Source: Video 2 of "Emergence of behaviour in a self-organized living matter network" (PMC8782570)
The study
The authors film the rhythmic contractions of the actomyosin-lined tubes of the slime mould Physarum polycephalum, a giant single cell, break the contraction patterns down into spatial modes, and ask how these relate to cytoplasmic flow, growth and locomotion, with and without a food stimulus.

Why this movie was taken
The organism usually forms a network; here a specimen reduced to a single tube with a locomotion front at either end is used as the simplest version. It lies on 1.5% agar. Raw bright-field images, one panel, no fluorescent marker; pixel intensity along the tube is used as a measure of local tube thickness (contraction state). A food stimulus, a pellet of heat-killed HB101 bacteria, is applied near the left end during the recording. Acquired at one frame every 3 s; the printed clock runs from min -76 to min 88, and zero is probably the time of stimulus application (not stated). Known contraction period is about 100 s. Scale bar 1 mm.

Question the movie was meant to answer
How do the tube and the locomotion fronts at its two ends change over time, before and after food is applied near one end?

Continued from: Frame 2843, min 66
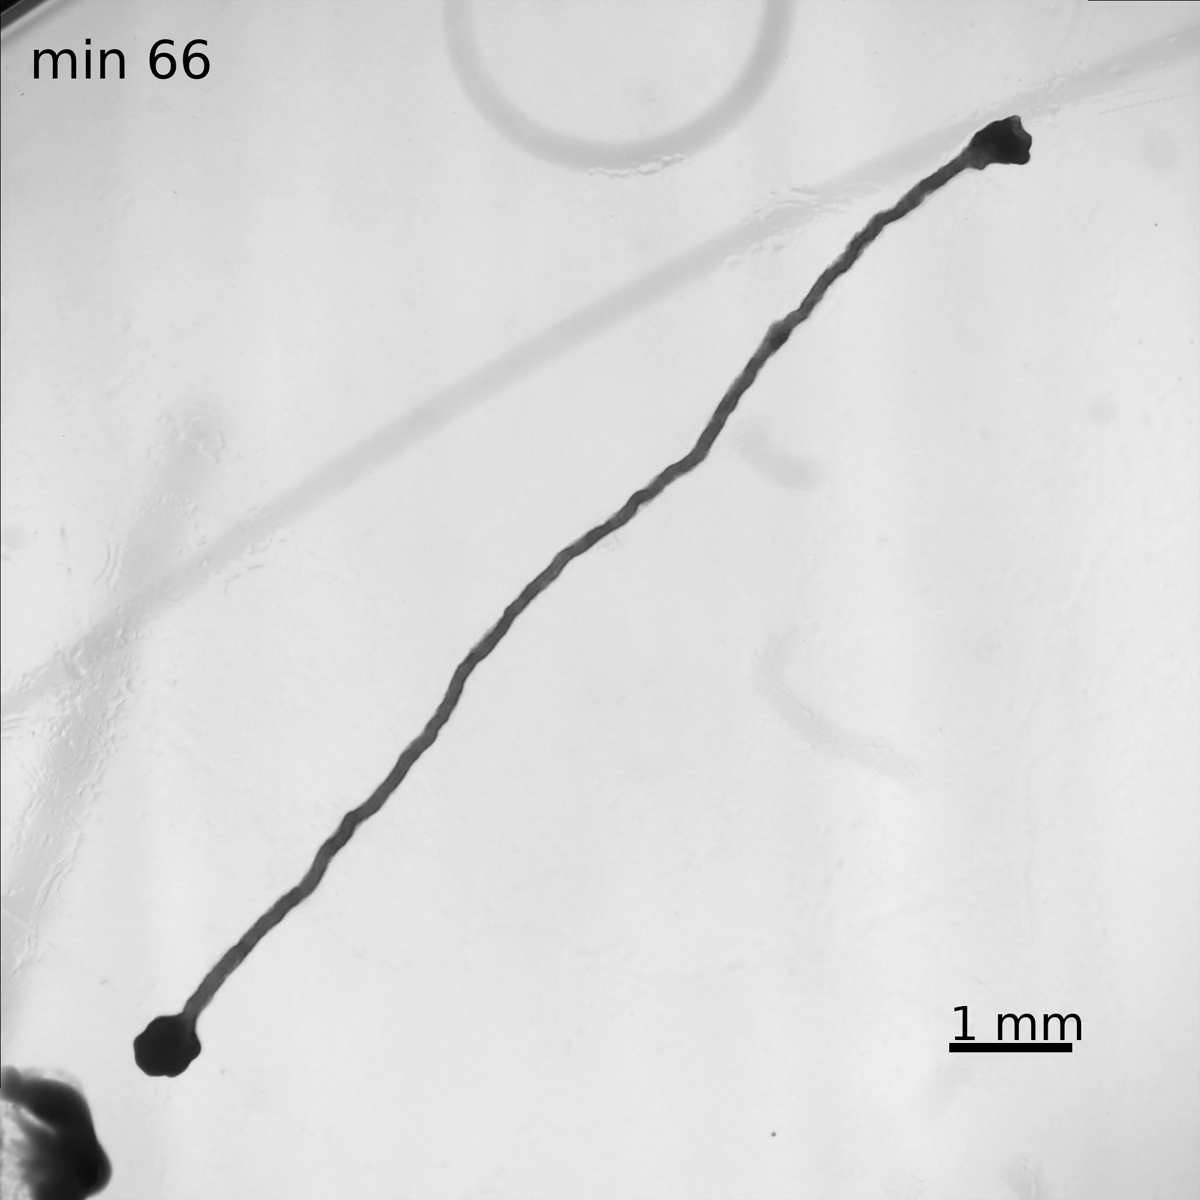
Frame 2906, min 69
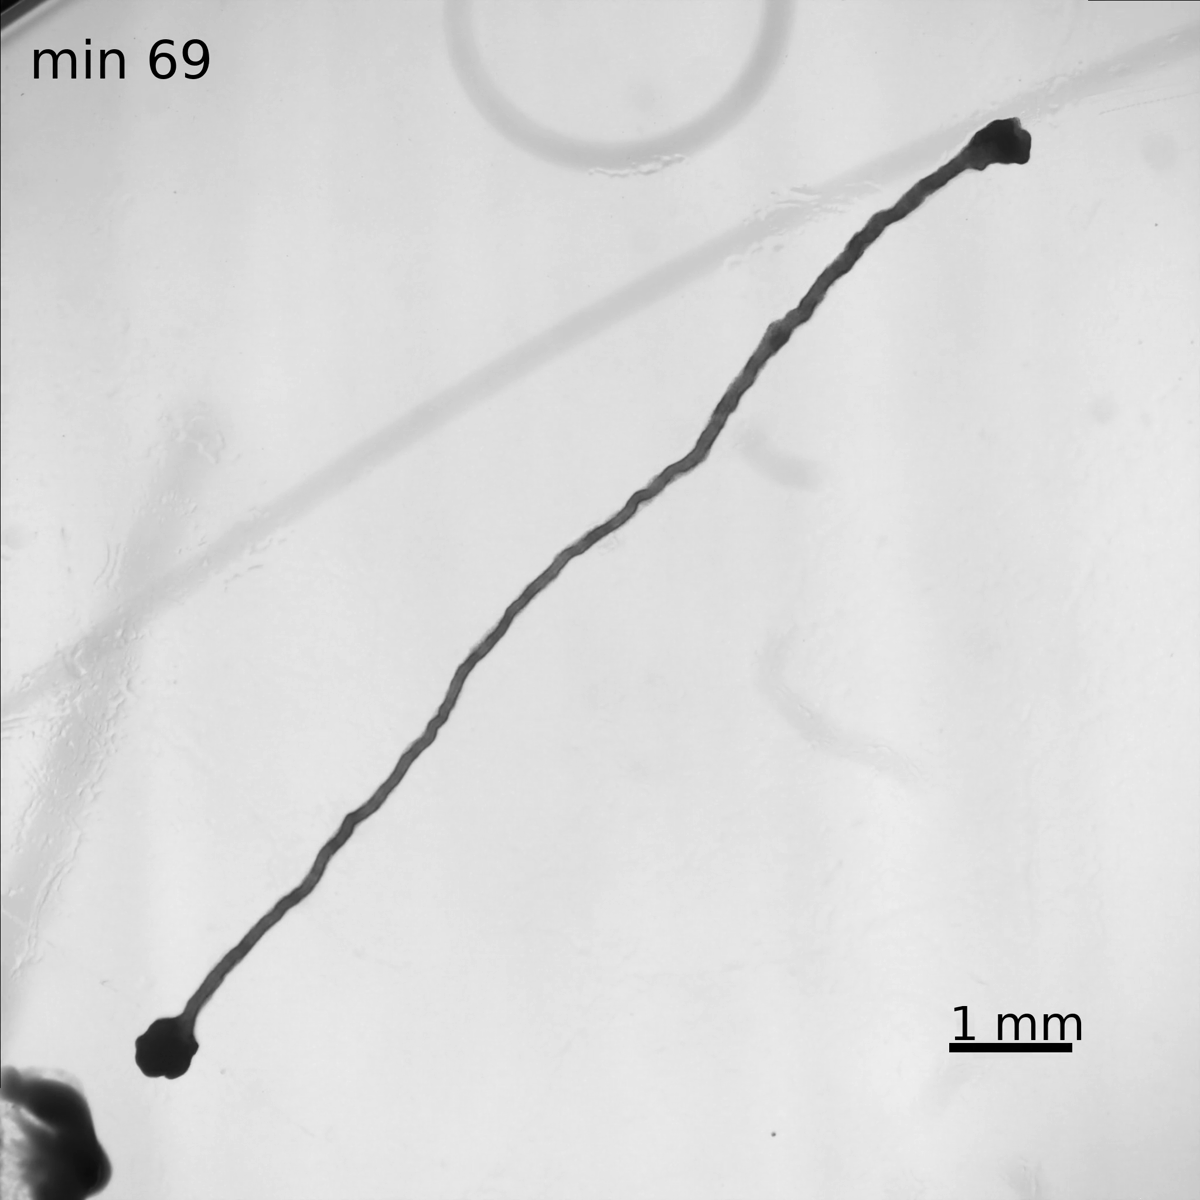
The cell is still cycling, on a rhythm of about two minutes, but its parts fall out of step, so that endoplasm moves from the left half and middle into the stretch behind the right cap. Around min 67 the tube fills along nearly its whole length, then the middle and right-hand stretch empty within about half a minute while the left half stays full. At the next filling, some 1.5 to 2 minutes after the first, only the right-hand stretch widens and darkens, while the middle and left half narrow to their thinnest, palest state here. A phase lag between the actomyosin of the two regions, with the right-hand stretch ahead, probably drives this swing.

Averaged over the cycles, the right-hand store has not regained volume, so the slimness I described at min 66 persists, and its old large bulges have not returned.

The left cap ends marginally smaller and more lobed, mostly as part of the cycle. The right cap becomes rounder without advancing. Neither end gains clearly, and there is no move toward the food.

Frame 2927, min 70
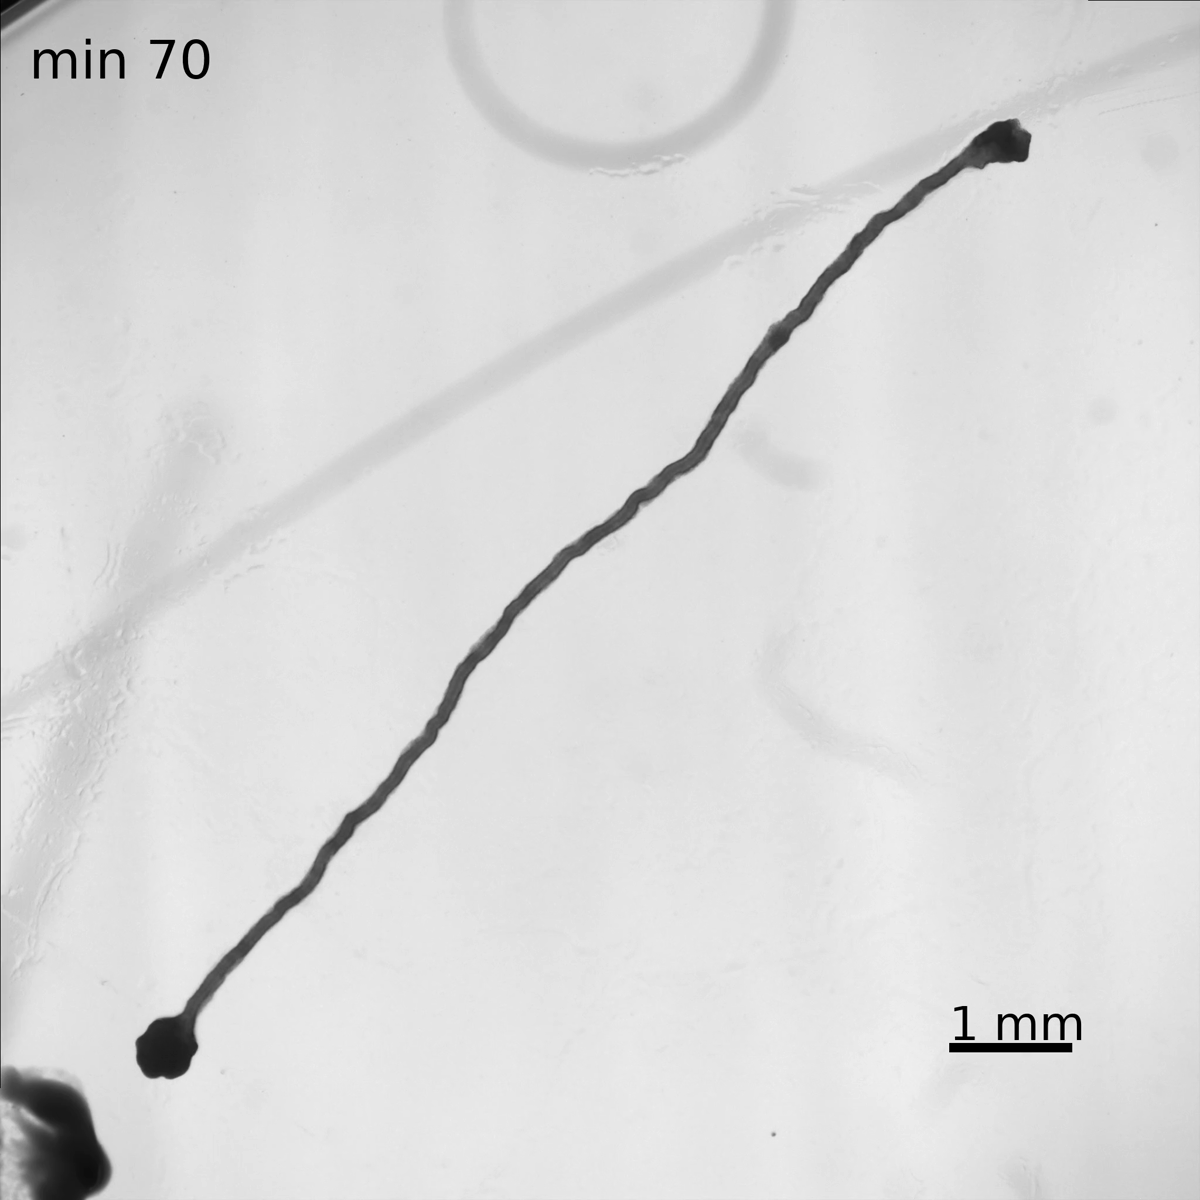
The cell passes a wave of filling and emptying from the right-hand stretch toward the food-side end, so endoplasm is probably moving back into the left half. The stretch behind the right cap starts full and stays so for roughly half a minute, while the slim middle widens and darkens. The right-hand stretch then contracts steadily to its narrowest, as the middle and left half reach their widest. By the end the middle is narrowing too, while the left half remains fuller than at the start.

This order shows that the right-hand stretch leads by roughly 40 s of a two-minute cycle. It is the same direction as when the left cap was filling after about min 18, and the opposite of the left-first order at min -11. The contrast I described at min 69 was therefore largely a snapshot of that lag.

The right cap's base becomes paler and more angular, so it gives up a little cytoplasm in this part of the cycle. The left cap is marginally smoother but no larger, so this time a wave toward the food brings no visible growth there.

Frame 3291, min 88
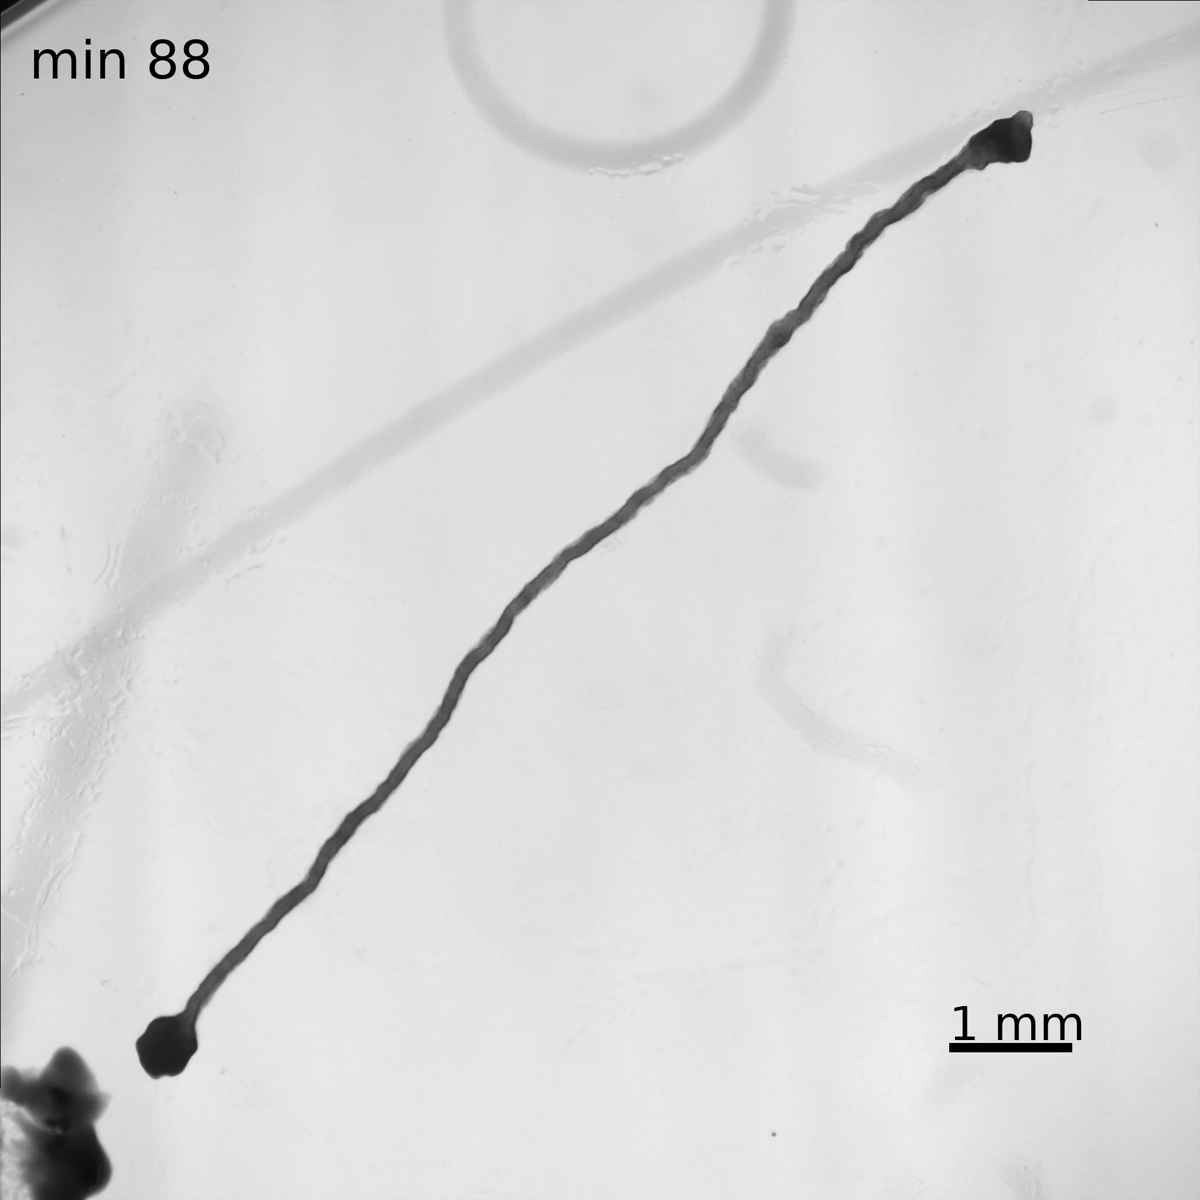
The cell spends these 18 minutes recycling endoplasm, and the small new outgrowth it makes is at the end farthest from the food. From about min 78 the right cap's edge moves outward by nearly 0.1 mm. A pale knob roughly 0.1 mm long stands out at its outer corner by about min 82 and persists. The cap's base is also darker than at min 70, so a locally weak patch of cortex has probably yielded to incoming cytoplasm.

The left cap gives back a little volume, most visibly around min 85, and its edge withdraws by a few hundredths of a millimetre, leaving a gap to the pellet of about 0.54 mm. The tube's slim and full states at min 73 and 76 are phases of the two-minute rhythm, because its average width hardly changes.

The food-side end still covers over half as much area again as before feeding, and the right cap remains smaller than it was then, yet neither has made a fan. If attractant caused the shift, its effect was a large filling bias for the first half hour that later partly reversed, and a spontaneous fluctuation remains possible. In the last half-minute a tool sweeps in and leaves a second dense body at the pellet, probably more food, too late to explain these changes.

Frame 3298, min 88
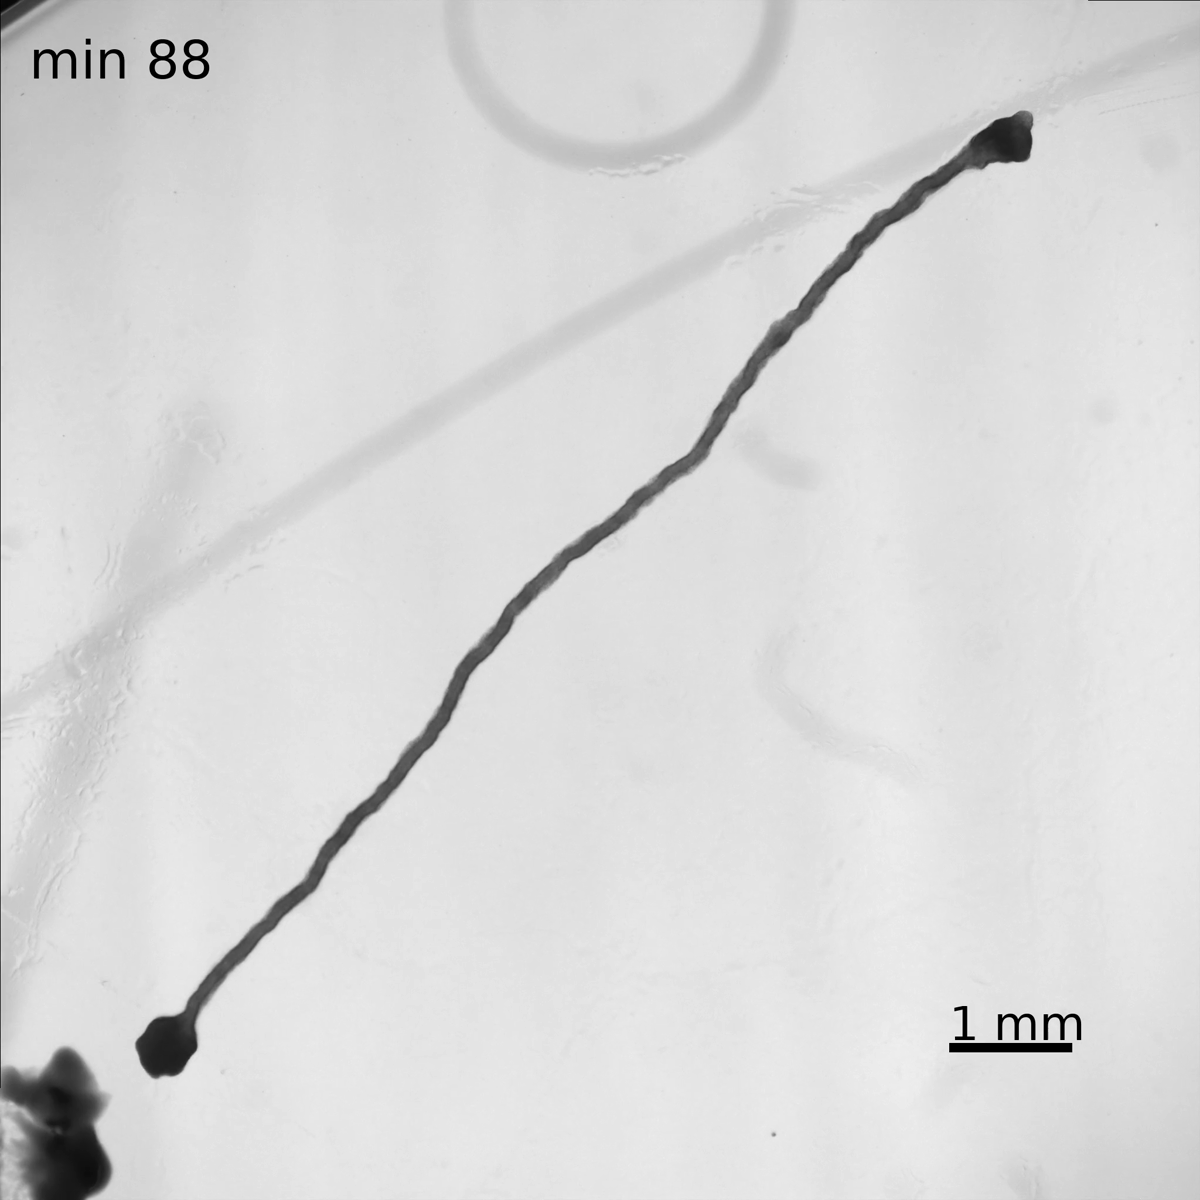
The cell shows no real change here, because only a few seconds pass, a small part of its roughly two-minute contraction cycle. The tube keeps the same width and density along its length, both caps hold their shape, and the small knob on the right cap is still there. No net transfer of endoplasm can be read from so short a step.

The recording therefore ends with the cell still a single tube about 10 mm long with a compact cap at each end, and neither has become a thin, spreading fan. Actomyosin contraction has moved cytoplasm back and forth throughout, but little of it has been turned into lasting advance. Each tip lies only 0.3 to 0.4 mm beyond where it started. The food-side cap is clearly larger and denser than before feeding and the far cap smaller, yet the latest outgrowth is at the far end. This fits an attractant effect that was strong for about half an hour and then partly reversed; without an unfed control, spontaneous drift cannot be ruled out.

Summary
This *Physarum* cell is a closed tube of shared cytoplasm. From other work, actomyosin in the tube wall contracts every 1 to 2 minutes (PMC10234634) and pushes endoplasm back and forth; volume is banked wherever the cortex yields. Here the cycle lasts about 2.5 minutes early on and about 2 minutes late, so views a few minutes apart easily mistake its phase for transport.

From min -76 to about -25 the tube slims as both caps swell. A dense store forms behind the right cap, is fullest around min -42, and then empties slowly. From about min -25 the left cap loses volume while the right grows into a thick crescent about 0.65 mm wide. The pellet is placed about 0.6 mm beyond the left cap at min 0. The right cap begins to shrink within the first cycles. Around min 12 to 16 the contractions weaken along the whole tube, and they return by min 18 with the wave direction reversed, now running toward the food. The left cap fills from about min 12, peaks around min 34 at nearly twice its area at feeding, then gives some back. From min 53 to 66 both ends gain from the tube, and by about min 82 a small knob emerges on the right cap. Neither end forms a thin, spreading fan.

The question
Partly answered. Before food, both caps swell at the tube's expense, then the right pulls ahead and the left shrinks. After food, the balance reverses: by min 34 the left cap has doubled the area of the right, whereas at min 0 the right was the larger by more than half. By min 88 the two are closer in size, the left still over half as large again as at min 0, the right still smaller than it was then but carrying a new knob. The tube keeps its path and a length of about 10 mm. Each tip ends only 0.3 to 0.4 mm beyond its starting point; the left front closes about a quarter of the gap to the pellet and then retreats slightly. The direction of the shift and the left cap's delay fit an attractant effect. The right cap's early loss is less easily explained, and one cell without an unfed control cannot exclude touch or spontaneous drift.

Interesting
1. The contraction wave and net transport sometimes agree. From about min -16 to -4 the left half leads and the right cap gains; from min 18 to 34 the right-hand stretch leads and the left cap gains. At min 64 to 72 the right leads again without any gain on the left. Wave direction may therefore steer volume only when the receiving cortex is soft. Confidence is good for the reversal near min 18, moderate for the link to transport. Repeats with unfed controls, tracked particles and local stiffness measurements would test this.

2. The contractions nearly die down at min 12 to 16, just before the wave reverses and the cycle quickens. The cell may have to lose one coordinated pattern before it can adopt another. The lull is clear; that food caused it is a guess. Sham pellets, and pellets at either end, would separate food from touch and from drift.

3. The store behind the right cap fills and empties at the same sites from before min -51. It swings opposite to the left half before about min -22 but together with it just after feeding, and is nearly gone by min 88. The wall there may be locally softer or less contractile, and able to remodel. Confidence is high for the fixed sites and the change of phase, low for the cause. Actin and myosin staining, or local indentation, would help.

4. Both caps swell as mounds instead of spreading thinly. The cortex may yield without adhering or extending, or the cell may be too small or stressed. That they stay thick is clear; the cause is a guess. Varying cell volume, agar stiffness and recovery time after trimming would separate these.

